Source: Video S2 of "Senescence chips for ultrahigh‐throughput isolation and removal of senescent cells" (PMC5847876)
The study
The authors build a PDMS microfluidic chip with a slanted array of micropillars (a "3D filter array") and test how cells and beads of different sizes behave in it. The aim is to handle senescent cells, which are enlarged, in blood and bone marrow.

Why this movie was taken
It is part of the basic test of chip operation. Human mesenchymal stem cells (MSCs) were spiked into undiluted fresh human whole blood and run through a chip with a 4-µm filter array. Blood and a 1× PBS sheath buffer enter by separate inlets, pushed by syringe pumps. Single greyscale transmitted-light view on a microscope, with no fluorescent marker. The slanted shapes in a line are the micropillars; the large circles are not identified for this view. Whether the MSCs are basal or senescent, the flow rate and the frame interval are not stated. The printed scale bar is 100 pixels, with no micron value.

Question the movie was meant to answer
How do blood cells and MSCs move relative to the filter array under flow?

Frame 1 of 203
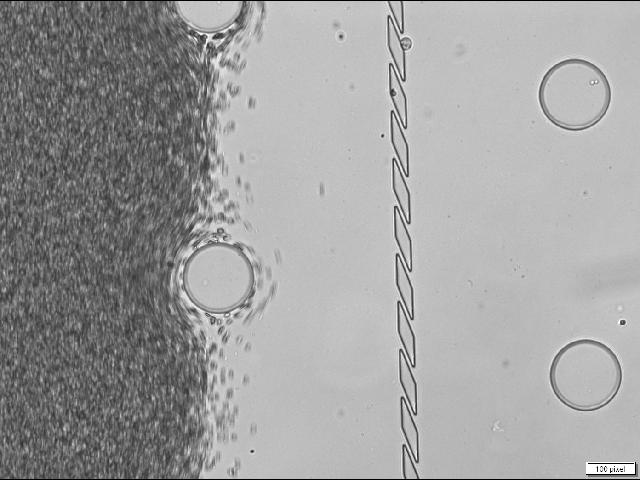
The chip carries undiluted blood and PBS side by side as two laminar streams, with almost no mixing except where cells collide or an obstacle bends the flow. Red cells make up nearly all of the blood. They are flexible discs about 8 µm wide and 2 µm thick, so they can usually fold through a 4-µm gap. Suspended MSCs, typically 15–30 µm with a bulky, stiff nucleus, should be held back, and senescent ones more so. The experiment tests whether flow and the slanted pillars keep these populations apart.

In this stretch a wide band of almost cell-free buffer separates the blood stream from the filter. Red cells are packed so densely that their absorption and scattering darken the stream, which would hide any MSC inside it. Motion-blurred cells run along the blood–buffer boundary and curve around the round posts (probably roof supports), while a few sharp cells at the posts' two ends along the stream are slow or stuck, as expected where flow stagnates. Only a loose fringe of red cells has strayed into the buffer, probably through collisions and deflection. One larger round cell sits against a pillar on the side away from the blood; it could be an MSC or a leukocyte. A small dark body sits at another pillar's blood-facing edge. One frame cannot give the flow direction.

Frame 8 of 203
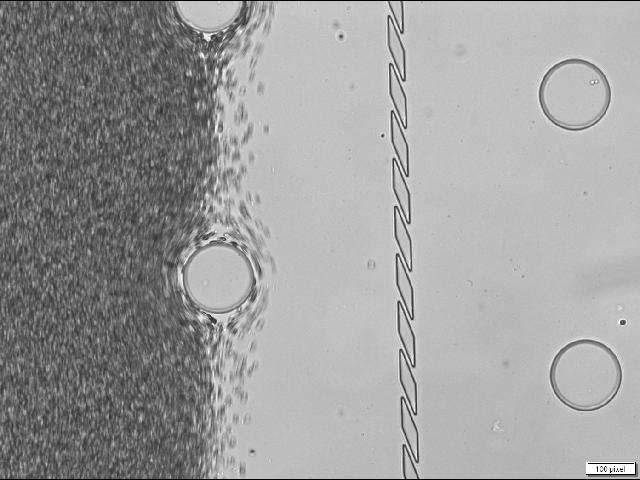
Larger round cells keep arriving on the side of the filter away from the blood and sweeping out, so the array is guiding them rather than trapping them. The one seen against a pillar earlier is gone in the next frame; a touching pair then lies beside pillars farther along, then a single cell somewhat back from there, and afterwards none. They are about one and a half to two times a red cell's width, or roughly 12–16 µm. Blood leukocytes average only 6–8 µm when round (PMC5529452), so size leans toward small MSCs without proving it. These look like separate arrivals, so they do not yet give the flow direction.

Only the blood inlet should supply cells. Larger cells on one side of the row and blood on the other therefore suggest that red cells crossed the gaps upstream and left the larger cells behind. That is an inference, since no crossing is visible here. The small dark body at a pillar's blood-facing edge has gone, so it was not lodged for long.

The blood–buffer boundary holds nearly steady, as laminar flow predicts. Red cells at the posts' ends rearrange, so most are lingering in slow flow, not firmly adherent. A few pale, isolated cells drift one at a time in the buffer between blood and filter.

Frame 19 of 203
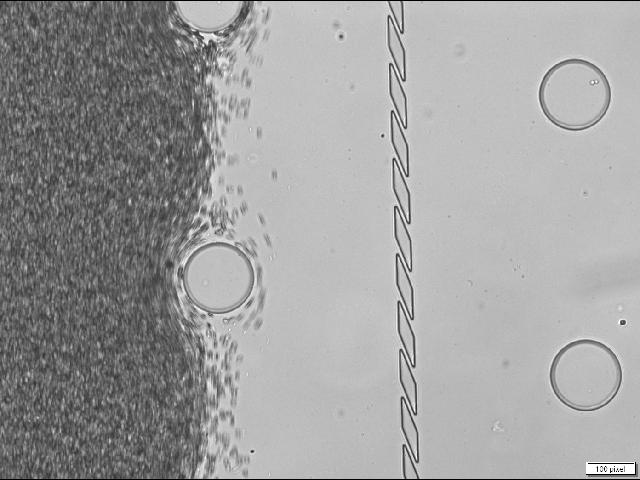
The flow direction along the filter is now settled, because the same cells can be followed as they slide along the side away from the blood. A touching pair, one cell darker than the other, advances over three successive frames by about five and then two pillar spacings. Its two cells swap order, so it tumbles as it goes. A lone dark cell later moves about six spacings the same way in one frame. This downstream direction is also the one in which the row leans away from the blood. Between these arrivals a cluster of about four cells passes, and by now the filter is clear. Even the cluster leaves no residue, as expected if flow along the pillars outweighs the pull into the gaps. Clumping fits MSCs, which can cling together through cadherins or incomplete dissociation, but leukocytes can also aggregate.

One larger, dark, round cell sits for a single frame just downstream of the post among the red cells, then clears. It is probably a leukocyte or a stray MSC, so the blood stream is not purely red cells. In another pillar device, 4.5-µm gaps stopped lymphocytes and 6.5-µm gaps stopped neutrophils while red cells passed far narrower ones (PMC5529452), so these 4-µm gaps should mostly hold leukocytes back too.

The red-cell fringe only fluctuates and stays away from the filter, so red-cell crossing is not seen here.

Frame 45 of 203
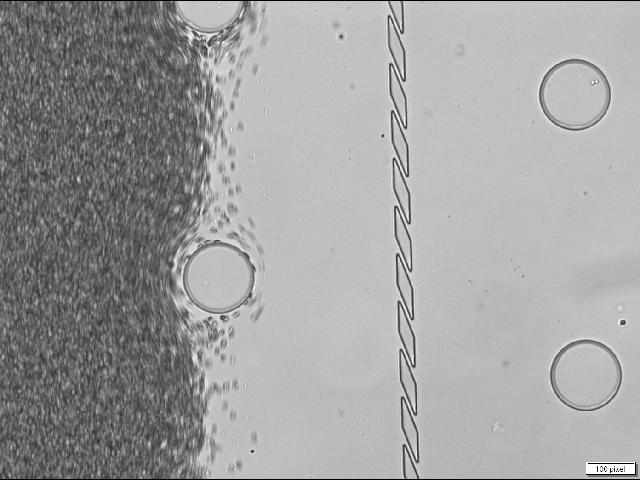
The filter carries its strangest passenger so far: a granular body about three red cells wide that spreads across the pillars onto both sides of the row. It keeps together while advancing downstream for three successive frames, about three pillar spacings at a time, and leaves nothing behind. It has no clear outline, only a speckled interior, so it is probably a burst or dying cell or a loose aggregate of platelets and debris; a large, granular MSC cannot be excluded. Lying across solid pillars as it moves, it may occupy some clearance above or below them rather than being pulled through one gap.

Before it, the pillars stay bare for a while. A round cell then rests against the same pillar in two successive frames, showing that contact can briefly halt a cell, while another appears downstream. Later come a single cell, then two close together, one of them darker. After the granular body, two more well-separated cells pass and the row clears. This contact suggests a weak cross-flow toward the blood side pressing cells against the gaps while stronger flow along the row sweeps them off.

A few red-cell-sized strays drift in the buffer on the blood side, but none is seen leaving a gap. The blood edge only fluctuates. A few sharp red cells line the post, where drag at its wall slows them; lasting adhesion is not shown.

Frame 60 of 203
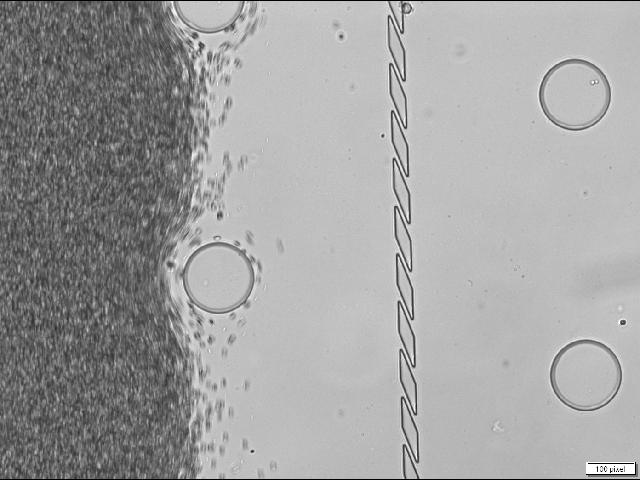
The filter is still carrying occasional larger cells along its side away from the blood without holding them. The pillars stay bare for most of the interval, then a single pale round cell lies near the downstream end of the visible row. It is soon gone, and a darker cell now touches a pillar at the upstream end, a fresh arrival. The bare gaps between visits show that nothing is accumulating, though they cannot separate MSCs from leukocytes. Pale, isolated cells about the size of a red cell appear several times in the buffer on the blood side of the filter. They may have slipped through gaps or strayed from the blood, but no crossing is visible.

At the post, red cells gather where the flow stagnates, then largely disperse, supporting slow transit rather than firm adhesion. One small dark body on the post's blood-facing side has held its position since the start while red cells stream past. It is probably stuck to the channel floor or roof, perhaps as a damaged cell, a platelet clump or debris. The blood edge finishes slightly farther from the filter, a shift that small pump imbalances could cause.

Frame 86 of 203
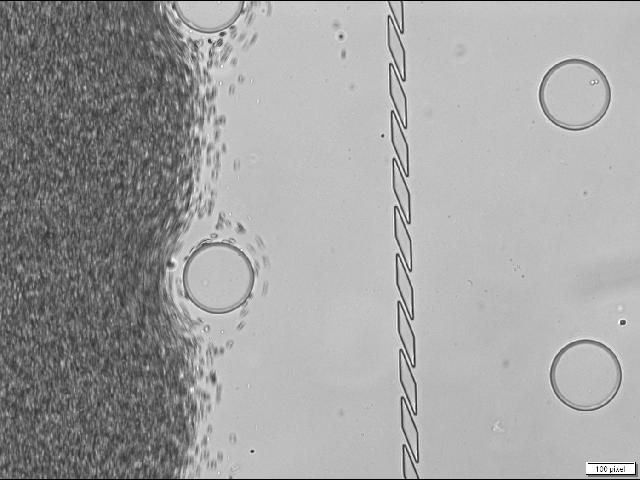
The filter now passes a busier run of larger cells, all moving downstream along the side away from the blood, and none is held. The dark cell seen last is swept about seven pillar spacings in one frame; the round cell that next appears near its old place is a new arrival. A trio follows, a touching pair with a single cell just ahead, then two separate cells, one of them among the largest so far. A touching pair is followed over three frames, moving only three to four spacings at a time. Later a dark cell trailing a small tag enters at the upstream end and covers nearly nine spacings in one frame, and the filter clears. These unequal speeds suggest that cells pressed or tumbling against the pillars are slowed, while others ride in faster fluid.

At the post, red cells collect where flow stagnates, disperse, then line the wall again, so this remains a slow, renewing population. The blood stream lies farther from the filter than earlier in the movie. The dark body on the blood-facing side stays put throughout, strengthening the case that it is stuck. A dark, elongated cell has newly appeared in the buffer between blood and filter, probably a red cell that strayed; it shows no crossing.

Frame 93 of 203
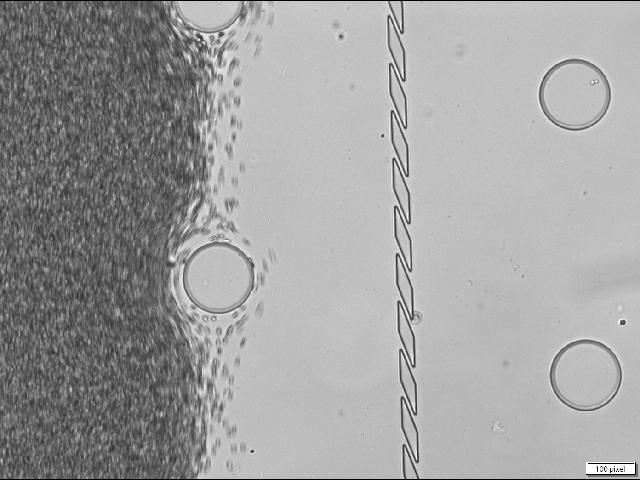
The filter keeps excluding larger cells without accumulating them. A pale round cell lies beside the pillars near the downstream end, and next a sharper cell touches a pillar farther upstream; since cells move downstream, these are separate arrivals. The side away from the blood then clears, and now another cell rests beside a gap. Its mottled interior suggests a nucleated, granular cell, but that fits both a leukocyte and an MSC.

A smaller pale cell appears for one frame on the blood side, close to the pillars. It is about the size of a red cell, so it could have squeezed through there, but again no crossing is visible.

The red-cell fringe finishes slightly broader and more populated, probably through a small change in the balance of blood and buffer flow, yet a wide band of buffer still separates it from the filter. The elongated stray cell noted earlier has been swept away, while the dark body beside the post remains stuck.

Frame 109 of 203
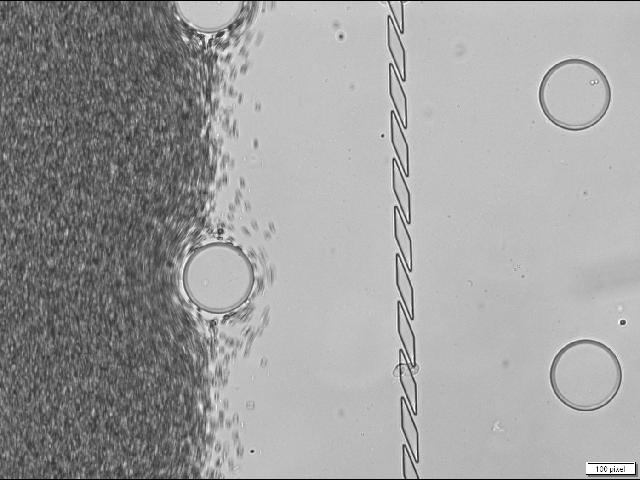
The filter is now carrying one body that straddles it, bulging on both sides of the row, and this single body steps downstream from gap to gap. After a long bare stretch it enters at the upstream end and appears in each of the last seven frames. Each view finds it at nearly the same place relative to a gap, one pillar spacing farther on, except for one double step. Other cells cover several spacings in a frame, so it probably pauses at each gap and then slips past the next pillar.

The two lobes seem joined across the pillar. Cross-flow may pull the one on the blood side while a bulkier, stiffer part resists, but a cell threaded through a gap could not reach the next without withdrawing. More likely, part of it passes above or below the pillars, or two linked cells travel on opposite sides. The lobes keep their arrangement and no completed crossing is seen, so exclusion has not clearly failed, and no gap stays plugged.

Two larger round cells and a smaller body also pass on the side away from the blood. Red cells still gather and reshuffle around the post, with the stuck dark body unchanged.

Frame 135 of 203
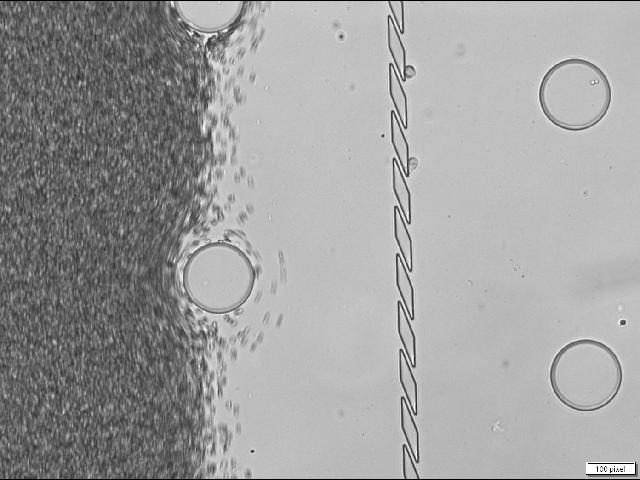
The filter passes more bodies that straddle it, and their movement argues against simple squeezing through a gap. The stepping body from the last note leaves at the downstream end. A second, with a round cell on the side away from the blood and a paler lobe across the row, moves about two spacings per frame and is seen lying over solid pillars. A cell caught in one gap could not do that, so it probably reaches above or below the pillars or is a linked pair. Smaller straddling bodies follow at gaps, one spacing apart. One stays at the same gap for two frames and is gone in the next; whether it crossed or was swept on cannot be told.

Along the side away from the blood, round cells, a touching pair and a tiny bright body pass. The tiny body crosses the whole visible row in three frames without entering a gap. A round cell is then held against the same pillar for three frames, the clearest brief arrest so far. Now two well-separated cells touch pillars, one about half a spacing beyond that site. Between arrivals the row clears, so lasting clogging remains unlikely.

A few red cells sweep wide around the post into the buffer as long streaks, as expected in faster flow away from its wall, but none reaches the filter.

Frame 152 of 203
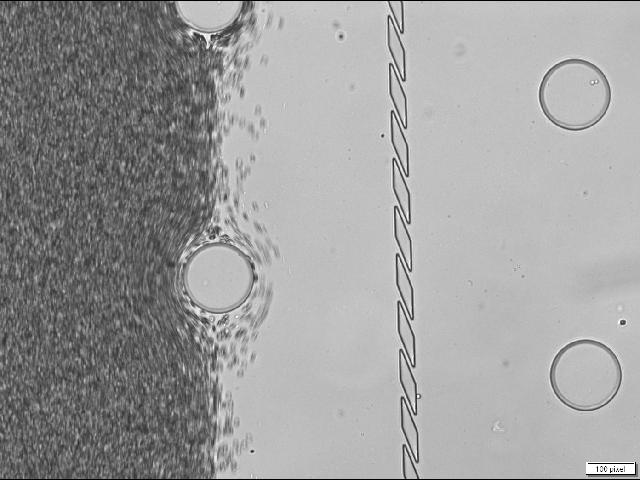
The filter still carries cells along its side away from the blood, and the arrivals now include much smaller bodies. The two cells seen last move on. A cell with a pale bulge attached, either a surface bleb or a clinging partner, creeps downstream over three frames by only one to two spacings at a time, while a dark single cell later covers nearly six in one frame. After a fainter one the pillars are bare.

Then tiny bright bodies, about half a red cell wide, appear one after another. One is seen near the upstream end and is gone in the next frame. Another enters there, runs the length of the row in three frames, and a third follows it to near the far end now. They are probably platelet clumps, droplets or cell fragments rather than intact MSCs. Though close to the 4-µm cutoff, the two that can be followed pass several gaps without being seen to enter, so flow along the row dominates the pull through it.

Isolated pale cells repeatedly appear in the buffer between blood and filter. Some may have crossed the filter before this stretch, but they could equally be strays from the blood. Red cells keep reshuffling around the post, and the blood edge finishes slightly farther into the buffer.

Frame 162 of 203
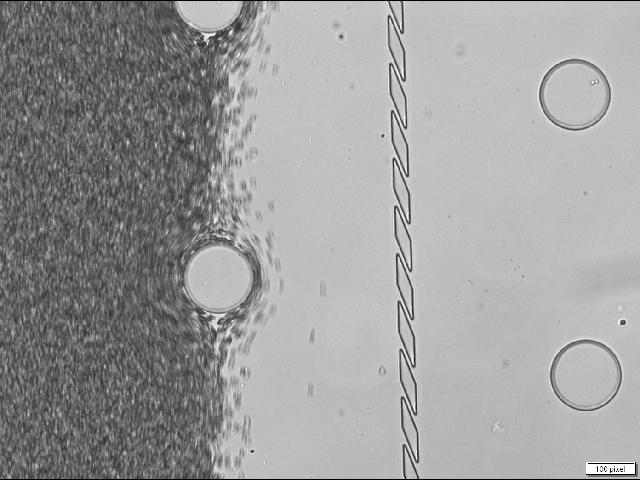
The filter still deflects larger cells along its side away from the blood, while the blood stream itself has broadened toward it. One of the larger round cells touches a pillar near the downstream end and is gone in the next frame, when another lies nearer the upstream end; a frame later a cell, probably that one, is leaving downstream. After a bare spell, a pale one arrives and clears. Lone pale cells are more frequent on the blood side, the latest near but not touching a pillar. Their different distances from the row suggest separate cells. They are about the size of a red cell, so red cells or small leukocytes that crossed the filter are possible, but no crossing is seen.

The blood edge now lies about three red-cell widths nearer the filter than at its farthest, probably because the balance of blood and buffer flow has shifted. More red cells therefore crowd around the middle post, and extra strays in the buffer could simply follow from this. Three streaked, elongated bodies, probably stray red cells, travel through the buffer without reaching the filter.

Red cells bunch at the upstream end of each post, while a small clear pocket opens at the downstream end. In flowing blood, cell-poor pockets often form just downstream of obstacles, so this agrees with the direction in which cells move along the filter.

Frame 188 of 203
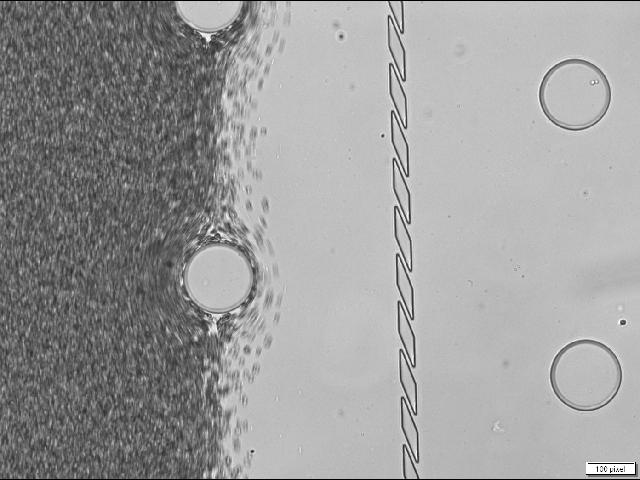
The filter still sheds cells of very different sizes on the side away from the blood. The pale cell near a pillar on the blood side has gone, so it was not lodged. A round cell passes, then a touching pair of large cells and soon afterwards a cluster of three, so clumps still arrive and leave. A dark single cell is carried about four to five pillar spacings in one frame, and tiny bright bodies pass repeatedly, two of them covering about five spacings in a frame. A doublet trailing thread-like material also passes; it may be cells joined by debris or released chromatin, but nothing here identifies the threads. All pillars are now clear, so neither singles, clumps nor the tiny bodies are plugging the gaps.

Single stray cells keep appearing in the buffer on the blood side, but none is seen crossing. The blood stream remains broad, with red cells crowded around the middle post. Fringe cells are still elongated along the flow, giving no sign that it has slowed.

The clear pocket at the downstream end of each post persists, as expected for a cell-poor wake. A looser patch also opens at the middle post's upstream end, so packing there fluctuates too.

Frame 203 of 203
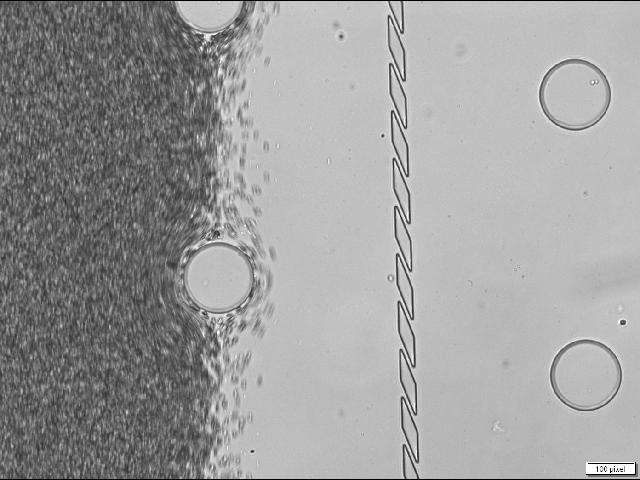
The filter ends the movie as it began, passing sparse cells along its side away from the blood without clogging. Round cells touch pillars and move on downstream, then a larger one with ragged material at its pillar-facing side passes mid-row. A tiny bright body follows, skimming the row over three frames at four to five spacings each without entering a gap, and this side clears. A small round cell now lies just beside a pillar on the blood side. It is about red-cell size, so it could be a red cell or small leukocyte that has just squeezed through the gap, but no crossing was caught and it could be a stray from the blood.

Several isolated cells in the buffer are streaked parallel to the row, which supports dominant flow along the filter with only weak cross-flow. Red cells now loosen at both ends of the middle post, so the downstream pocket is less distinct, though the cells on the filter have kept to the same direction throughout.

Overall, the movie supports guidance of larger cells without lasting capture. It neither identifies the MSCs nor demonstrates red-cell passage through the gaps.

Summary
The chip runs undiluted blood beside buffer as laminar streams, while a row of slanted micropillars sorts cells by size and deformability. Red cells, thin and flexible, should fold through 4-µm gaps; bulkier nucleated cells should be held back and swept along. Throughout frames 1–203, blood stayed dense on one side, with a fluctuating fringe of red cells entering the buffer; its edge drew back from the filter around frames 60–86 and lay about three red-cell widths nearer by frame 162. Larger round cells, about one and a half to two times a red cell's width, arrived sparsely along the filter's other side, singly, as pairs and as clusters of three or four (frames 15, 66, 167). Cells followed between frames (10–12, 16–17, 75–77, 81–82, 140–141) all moved the same way, from one to nine pillar spacings per frame. Some paused (31–32, 132–134), but every site cleared, so no clogging developed. A granular body crossed the view at frames 38–40, and bodies straddling the row stepped along it at frames 103–120. Tiny bright bodies skimmed the row from frame 122. Red cells lingered at the posts but kept exchanging, while one dark body beside the middle post stayed stuck throughout. Real times are unknown because the frame interval is not stated.

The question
The movie answers this partly. Nearly all visible red cells travel in the blood stream, bend around the posts and stay separated from the filter by buffer. Larger cells slide downstream along the pillars on the opposite side and leave without lasting capture. Since only the blood inlet should supply cells, this arrangement suggests that blood cells crossed the filter upstream while larger cells were retained. In a companion bead movie, near the end of such a row, small beads likewise lie on one side and large beads on the other. No red-cell crossing is seen here, however. The larger cells exceed the 6–8 µm typical of round blood leukocytes (PMC5529452), which leans toward MSCs, but no marker identifies them. Separation efficiency remains undetermined; a small cell on the blood side at frame 203 is ambiguous.

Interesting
1. Some bodies straddle the row as they travel. One steps gap by gap in frames 103–111, nearly always one spacing per frame; another lies over solid pillars in frames 110–112. That they move while straddling is certain. Threading through a gap is therefore unlikely; clearance above or below the pillars, or linked cells, is a guess. One straddling body halts at frames 119–120 and its fate is unseen. High-speed imaging with nuclear and membrane dyes and side views would test this.

2. Pale, roughly red-cell-sized cells occur in the buffer near the filter, more often in the second half. They could be red cells or small leukocytes that crossed, or strays from the blood, whose edge also moved closer. Their presence is fairly certain, their origin is not. CD45 and glycophorin A labelling with continuous tracking would separate these options.

3. A speckled body about three red cells wide, without a clear outline, passes at frames 38–40, and ragged or thread-like material accompanies cells at frames 176 and 197. Cell damage, platelet clumps or debris could explain them, with low confidence. A viability dye, a DNA dye and CD41 staining, with a run without added MSCs, would help.

